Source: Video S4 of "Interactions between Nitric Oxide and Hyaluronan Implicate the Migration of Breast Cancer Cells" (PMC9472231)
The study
The authors examine how nitric oxide reacts with hyaluronan (hyaluronic acid, HA), a polymer of the extracellular matrix, and test what the nitric oxide donor DETA-NO and HA, alone or together, do to triple-negative breast cancer cell lines.

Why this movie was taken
It is the untreated control of a wound healing assay without a chemoattractant gradient; companion movies show cells given DETA-NO, HA or both. MDA-MB-231 cells were grown overnight in the two wells of a silicone insert, which was then removed to leave a cell-free gap, and the medium was changed to serum-free RPMI. Single panel, label-free greyscale images from an IncuCyte S3 live-cell system; no fluorescent marker is described for this assay. One image per hour for 24 h; the printed clock runs from 0d 0h 0m to 1d 0h 0m. Scale bar 800 µm; field 2.74 x 2.42 mm.

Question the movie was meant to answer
Without any treatment, how do the cells and the width of the gap change, if at all, over 24 h?

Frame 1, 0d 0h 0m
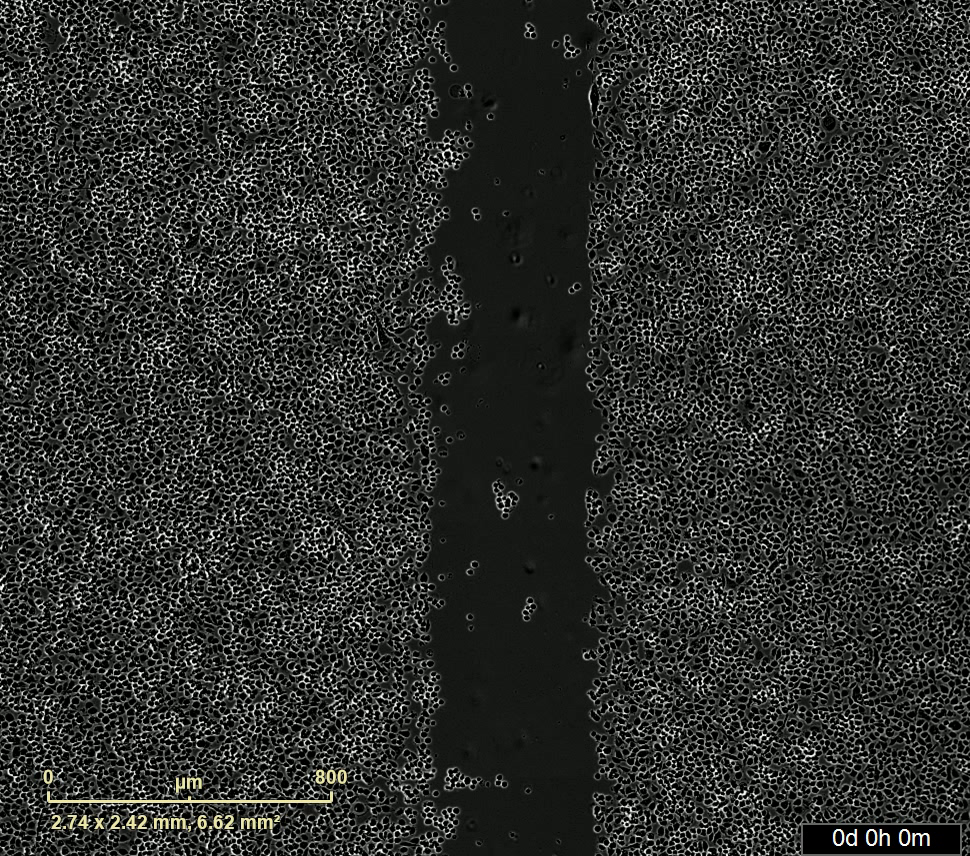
Two dense sheets of MDA-MB-231 cells face each other across a strip of bare substrate, left where the silicone insert's wall kept cells from settling. Because a lifted barrier, unlike a scratch, should leave few torn cells, the main stimulus is free space. These triple-negative cells are mesenchymal-like, with little E-cadherin; in other work they migrate largely as individuals, extending actin-driven lamellipodia, gripping through integrins and contracting the rear with myosin. The sheets may therefore fray and scatter into the gap rather than advance as joined fronts. Serum-free medium removes growth factors and should limit, though not abolish, division, and no gradient supplies direction, so the movie probes baseline motility, which the nitric oxide donor and HA will be judged against.

At the start the gap is about 450 µm wide and its edges are fairly straight, still following the insert wall. Most cells are small, rounded and refractile, packed tightly with only a few elongated, which suggests crowding and incomplete spreading; one still image cannot separate these. Border cells show no clear protrusions toward the space. The few single cells and clusters inside the gap probably came loose or leaked under the insert, since migration has had no time to put them there.

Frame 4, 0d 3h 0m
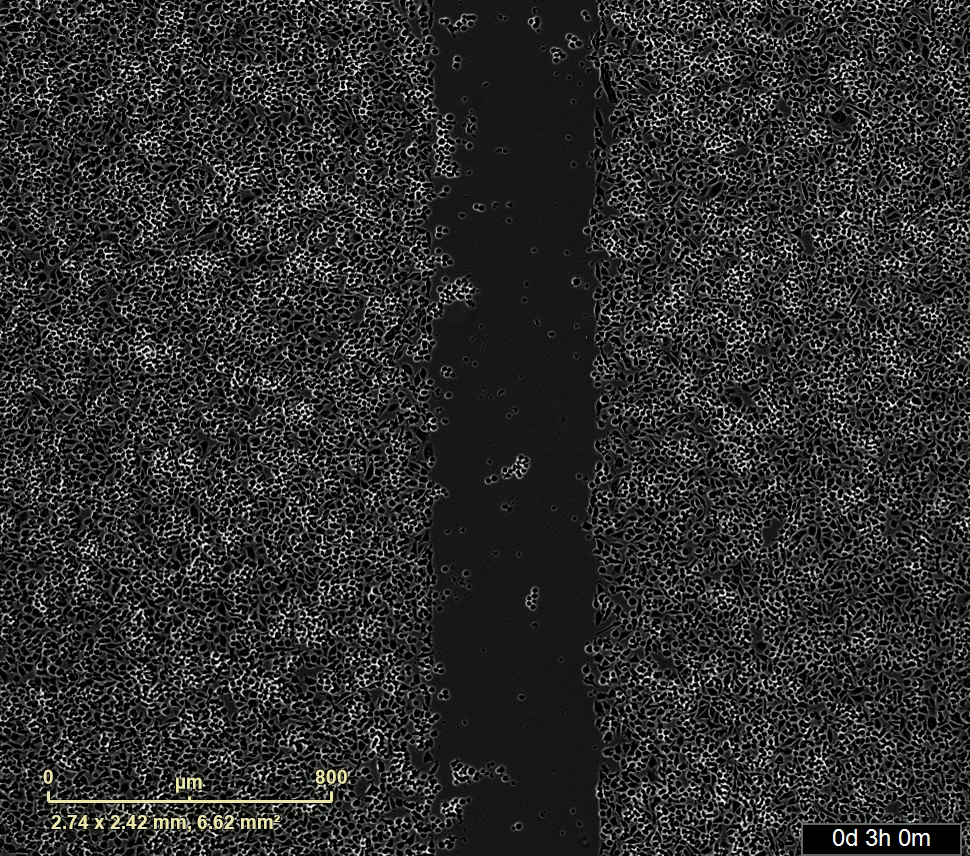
The sheets are remodelling internally before any invasion: over three hours, more MDA-MB-231 cells flatten and elongate, while the gap stays about 450 µm wide. Spindle-shaped and broader cells now show between patches of rounded, refractile ones. This supports incomplete spreading as part of the initial rounding, with integrin adhesion and actin assembly probably flattening cells where they find substrate. The rounded patches may be cells crowded out of the basal layer or loosely attached on top, but a label-free view from one plane cannot tell.

Cells at the border flatten too, yet several lie along the edge rather than pointing into the gap, and no leading lamellipodia are evident. Slow polarisation without serum could explain this, as could poor adhesion to the surface where the insert sat. The small isolated bodies in the gap roughly double by 1 h, just as blurred, out-of-focus material over it disappears. Suspended cells and fragments have therefore probably settled there, so their arrival is not migration. Most cells already in the gap remain rounded, and their clusters rearrange without spreading, which fits weak attachment or poor viability.

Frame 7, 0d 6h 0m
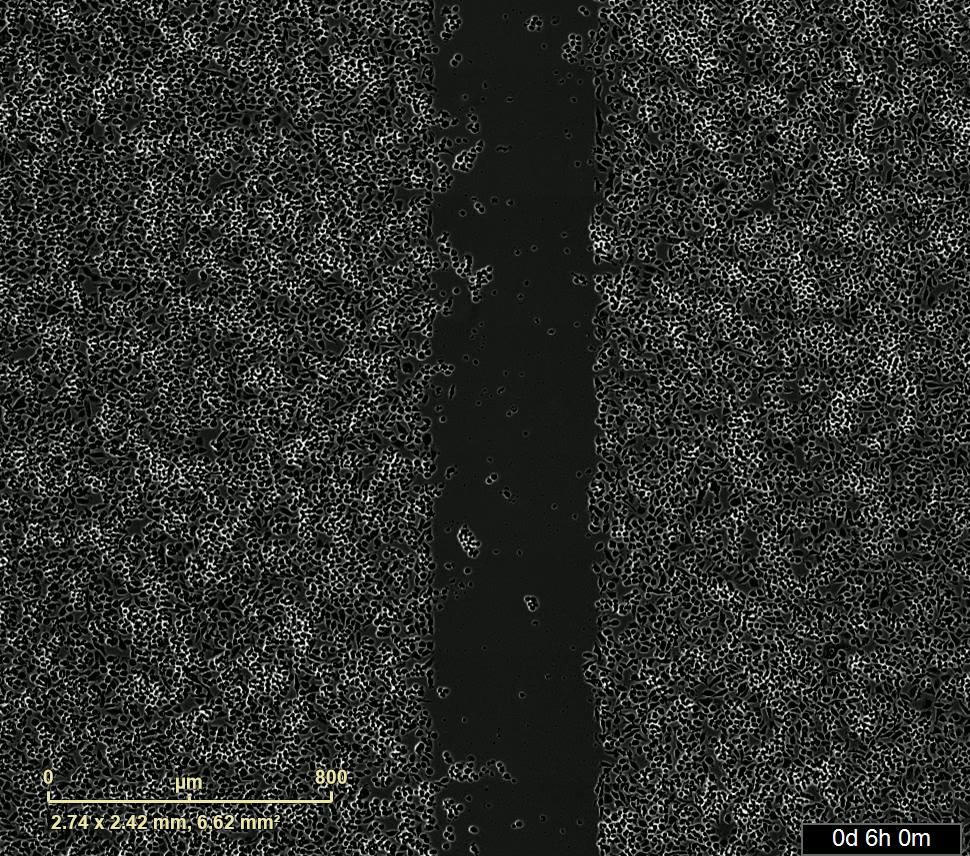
The MDA-MB-231 cells keep rearranging within their sheets without colonising the gap, which is still about 450 µm wide six hours after the insert was lifted. Rounded, refractile patches regroup from hour to hour, and more small smooth clearings open between them. The cells are therefore motile, or at least easily displaced, while the border stays put. Cell–cell clumping and cortical contraction probably outcompete adhesion in places, although some clearings could hold very thinly spread cells.

In mid-gap, one rounded cluster shifts by roughly 150 µm within the first hour, then more slowly, leaving a few cells behind. That is well above the median speed of about 34 µm per hour reported for single MDA-MB-231 cells (PMC4049640), so it probably rolled or drifted, which strengthens the case for weak attachment. Clumps jutting from the borders also reshape without spreading, so they are poor evidence of invasion.

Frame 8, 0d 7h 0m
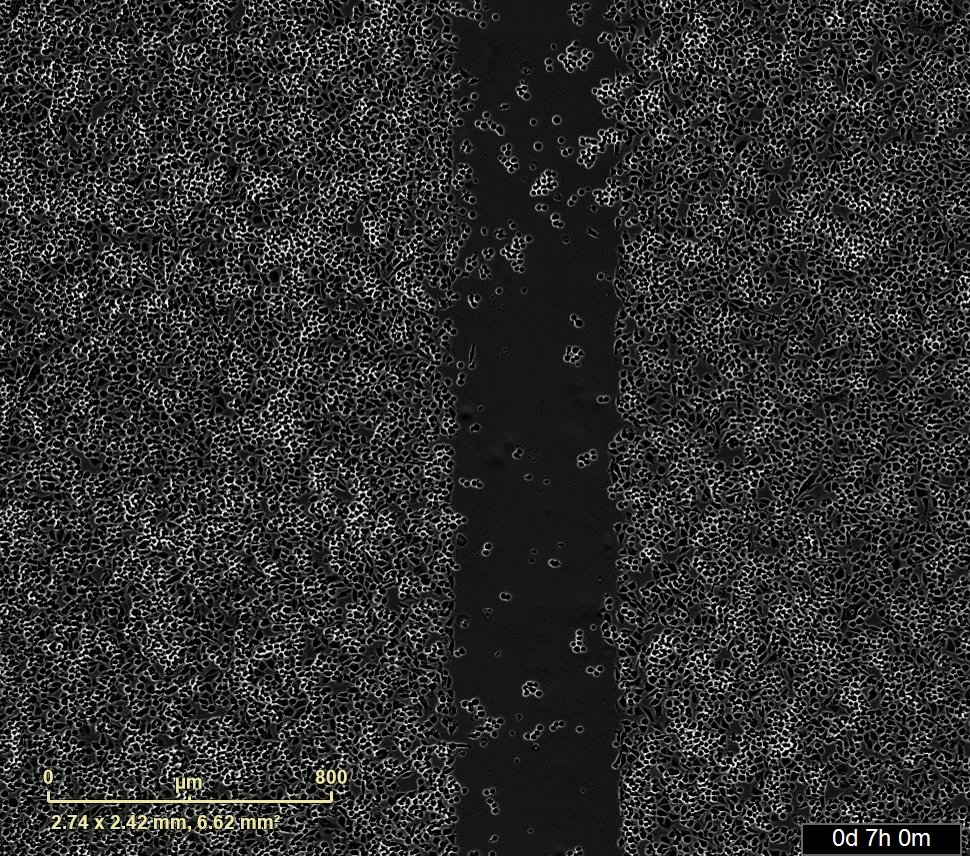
The loosely held cells are redistributed while the MDA-MB-231 sheets stay put. Both borders lie about 55 µm further over in the same direction, but the gap is still about 450 µm wide. Cell patterns in both sheets match the previous hour once the view is moved by that amount and by about 115 µm along the gap, so the imaged field shifted and this displacement is not migration. Most of the field overlaps with that of an hour ago, so the gap's change is not simply a different stretch coming into view.

Rounded clumps now crowd one end of the gap, including some resting against a border that was nearly bare there, while several that jutted from the opposite border, and many small bodies in mid-gap, are gone. The companion wells jump at the same hour and blurred material again floats over the gap, so handling of the plate probably dislodged weakly attached cells, which then settled elsewhere. Their arrival says nothing about invasion. By contrast, a spindle-shaped cell just inside the gap keeps its place through the disturbance, which suggests that spread cells grip this surface and rounded ones do not. Border cells still show no broad lamellipodial advance.

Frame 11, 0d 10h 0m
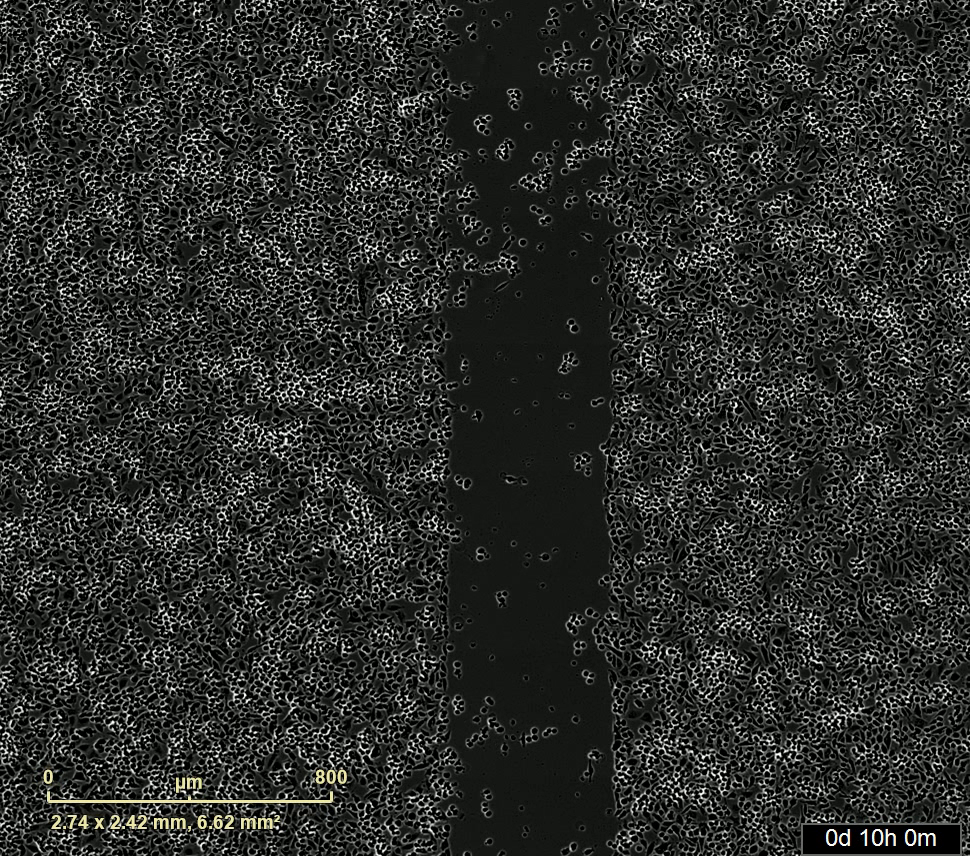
The MDA-MB-231 sheets are sorting into a coarser patchwork instead of closing the gap, which stays about 450-460 µm wide; the borders' slight common shift again looks like the field moving. Between 7 and 10 h, flat or spindle-shaped cells and smooth clearings become more evident around patches of rounded, refractile cells. Probably some cells gain integrin-based adhesion and spread, while their neighbours bunch or pile up; a sheet this crowded can rearrange without any net outward movement.

Several rounded clumps in the gap now keep nearly the same places from hour to hour. This tempers my earlier emphasis on weak attachment: at least some are held, or simply undisturbed. Other clumps, toward the more populated end, split and regroup, and a few elongated cells lie in the gap. The surface therefore probably permits some spreading, so slow polarisation without serum, or a lack of sustained directional movement, becomes a likelier reason for the stalled borders.

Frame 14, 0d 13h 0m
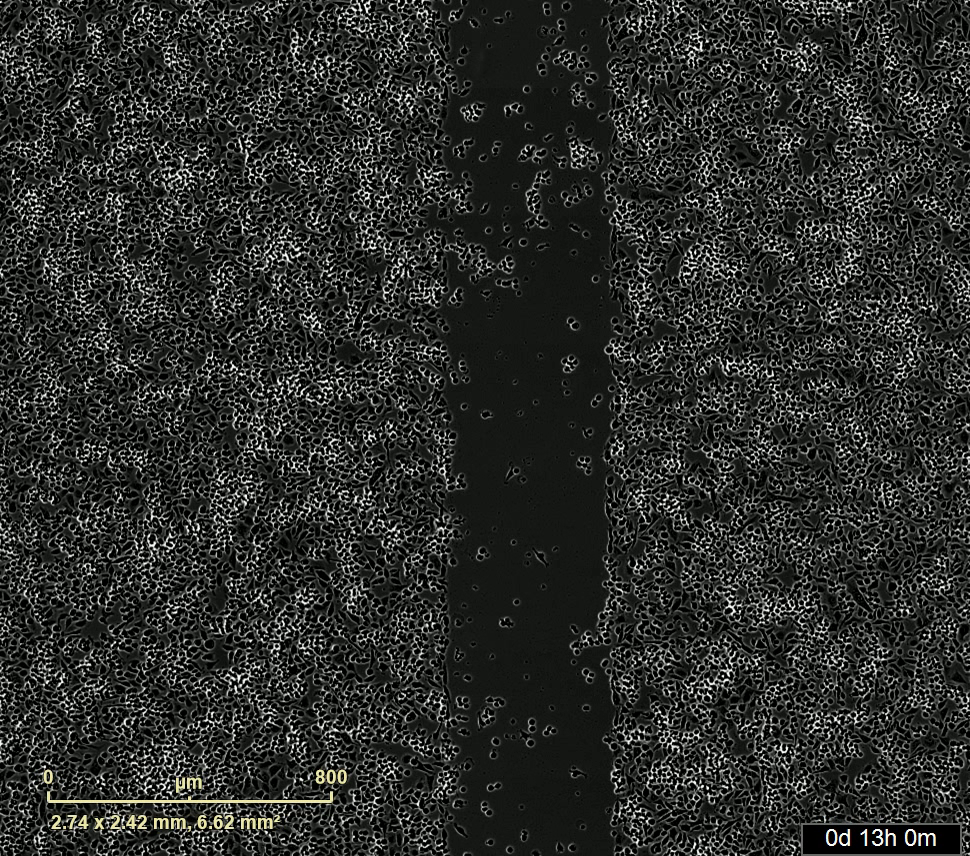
The MDA-MB-231 sheets still spend their motility internally: the gap stays about 450–460 µm wide from 10 to 13 h, with no field shift this time to confuse the reading. Smooth clearings bordered by elongated, sometimes radially arranged cells are more conspicuous between compact patches of rounded ones. At least one clearing keeps its place from 12 to 13 h, while others open or fill hourly. Spread cells are probably pulling and repositioning locally, without the shared direction needed to move a border.

In the gap, a cluster toward the populated end has become a loose chain, while several other clumps hardly move. A few isolated cells in mid-gap now have angular or spindle outlines, which supports the view that this surface permits adhesion. Poor adhesion alone therefore explains the stalled borders less well; weak polarisation without serum remains plausible, though these frames cannot test it.

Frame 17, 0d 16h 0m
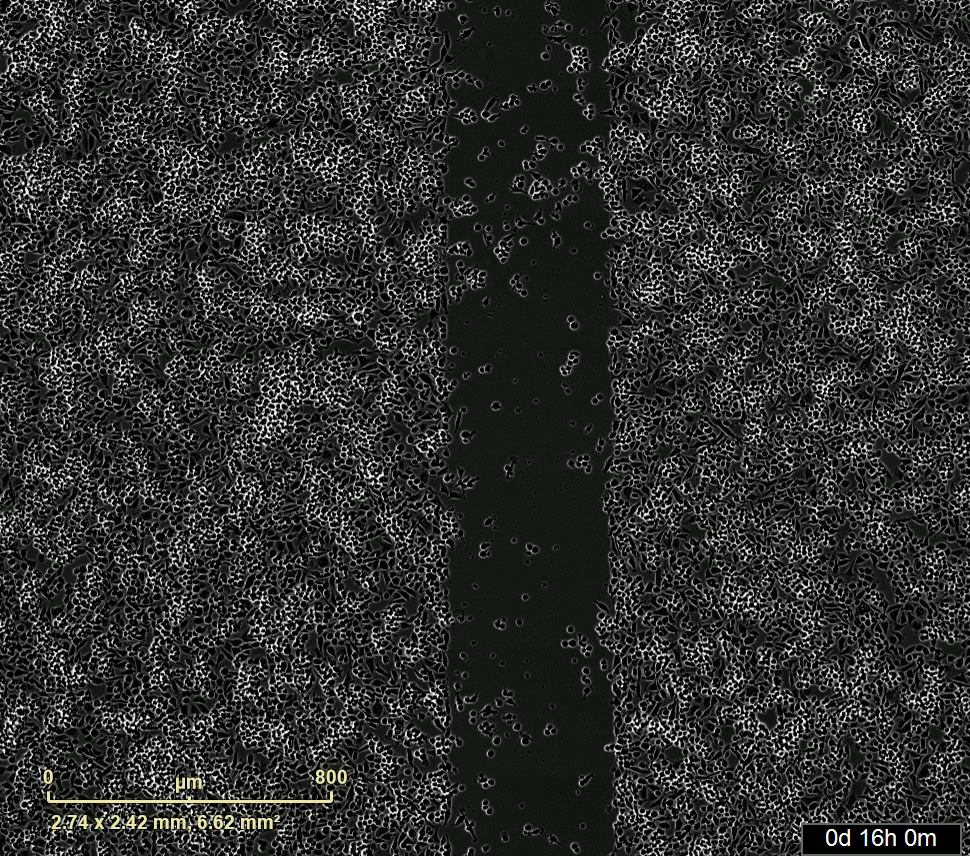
The MDA-MB-231 sheets continue to turn over in place without closing the gap, which remains about 450 µm wide from 13 to 16 h with both borders essentially stationary. Within one sheet, rounded cells gather into a broad compact patch between 15 and 16 h, while a nearby clearing keeps its place for several hours and then narrows. Local contraction, clumping and respreading probably act on different timescales, producing rearrangement without a shared outward direction.

In the gap, the loose chain breaks into smaller clumps that spread out among more single cells, some elongated; a few now lie against the borders. This loosening could combine active crawling and passive drift. Near mid-gap, the spindle-shaped cell of 13 h is replaced by a rounded pair at 14 h, a single elongated outline at 15 h and a rounded pair again at 16 h, all within about 60 µm. If these are the same cells, they round up and respread within an hour, so adhesion there is reversible; the return to one elongated outline makes a single division a poorer explanation, though a newcomer is possible. The borders roughen locally, still without sustained invasion.

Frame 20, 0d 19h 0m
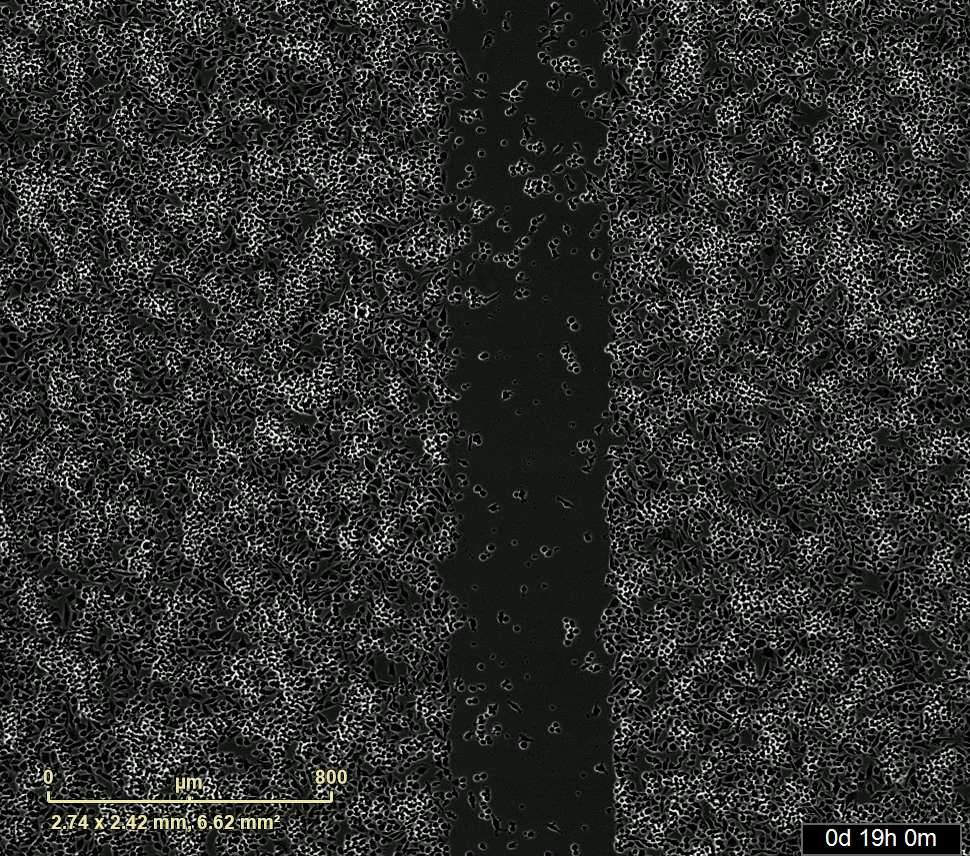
The MDA-MB-231 cells keep moving without closing the gap, still about 445 µm wide between the dense sheets from 16 to 19 h; its borders roughen only locally. Within one sheet, the broad patch of rounded cells that had just gathered breaks into smaller patches, with a smooth clearing between two of them by 19 h. Such clumping is therefore reversible within hours, probably because cells alternate between contracting together and respreading.

In the gap, more isolated cells have angular or spindle outlines. One small mid-gap group appears to move about 75 µm over the three hours, if it is the same group throughout. That pace, about 25 µm per hour, is plausible for crawling, since a median near 34 µm per hour is reported for these cells (PMC4049640), though drift is possible; a nearby rounded pair moves less than half as far. Persistent outward movement at that rate would have visibly advanced the borders by now. Lack of shared direction, or failure of border cells to leave their crowded neighbours, thus looks more limiting than a simple inability to move.

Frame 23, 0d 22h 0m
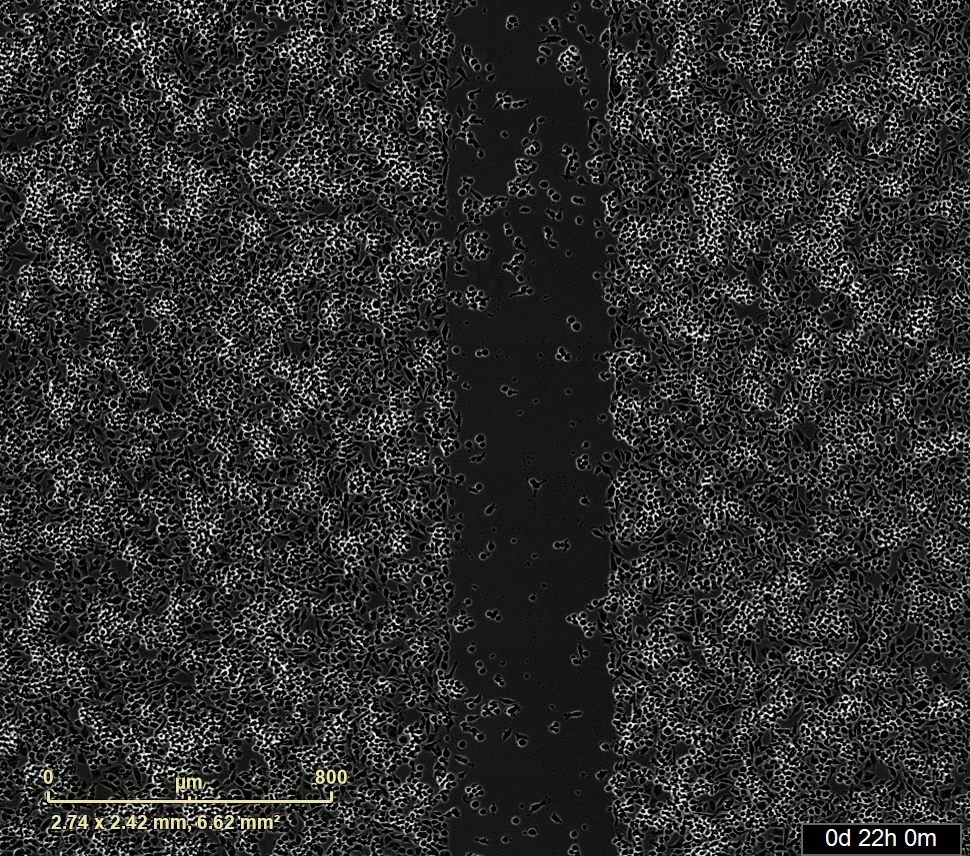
The MDA-MB-231 cells still migrate locally without colonising: the dense sheets stay about 445 µm apart from 19 to 22 h, while patches of rounded cells and smooth clearings keep forming and dissolving within them. An elongated clearing bordered by spread cells at 21 h is no longer distinct at 22 h, so local spreading and contraction remain brisk without any net outward push.

In the gap, a mid-gap spindle cell and a nearby small group draw closer by 20 h, then part. At 21 h the group's place holds one spindle well over 100 µm long, perhaps two cells end to end, while the first spindle lies separately; by 22 h a three-pronged cell stands where the long one was. If these are the same cells, they grip and repolarise within an hour rather than holding one heading. Elsewhere a loose group has tightened into a compact clump, so cell–cell clumping persists. A rounded clump that stood just off one border at 19 h is now joined to it by a few cells; this bulge therefore partly reflects a resident clump being linked to the sheet, not sustained invasion.

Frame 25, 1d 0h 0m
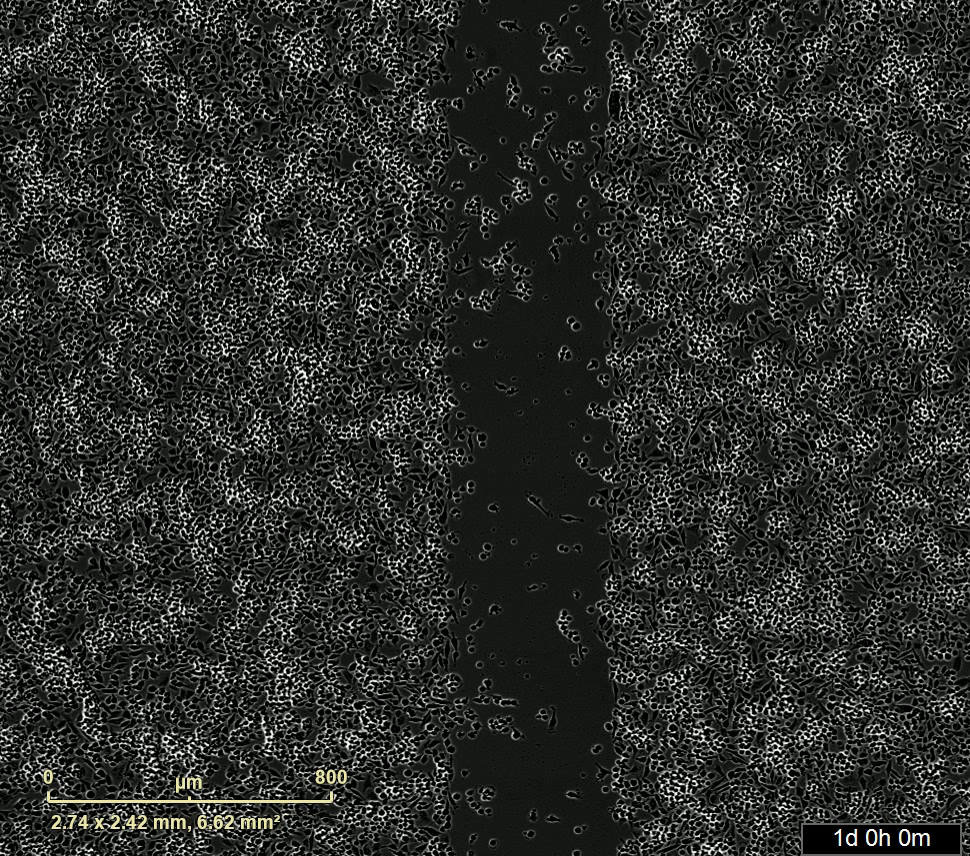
The MDA-MB-231 cells end the day motile but with very little net invasion: the dense sheets still stand about 440–445 µm apart, only some 10–15 µm closer than at the start, less than one cell length. The borders do fray in these last two hours, with single cells, pairs and spindles lying just ahead of the sheets in places. Compact patches and small clearings also keep reshaping inside the sheets, so the near-stationary borders do not mean inactive cells.

In mid-gap, the three-pronged cell becomes one elongated outline at 23 h, and two spindles lie there at 24 h. The second probably is a newcomer rather than a division product, because a spindle already lay between the first and one border at 23 h, about 40 µm from where the second appears. More spindles also appear at the populated end, while some rounded pairs hardly move. The clump joined to a border at 22 h stands apart again by 23 h, so that link was transient, not a foothold for advance.

The untreated baseline is therefore adhesion and local motility with only a slight, ragged advance. Lack of serum probably contributes, but without a serum-fed comparison, crowding and cell condition remain alternatives.

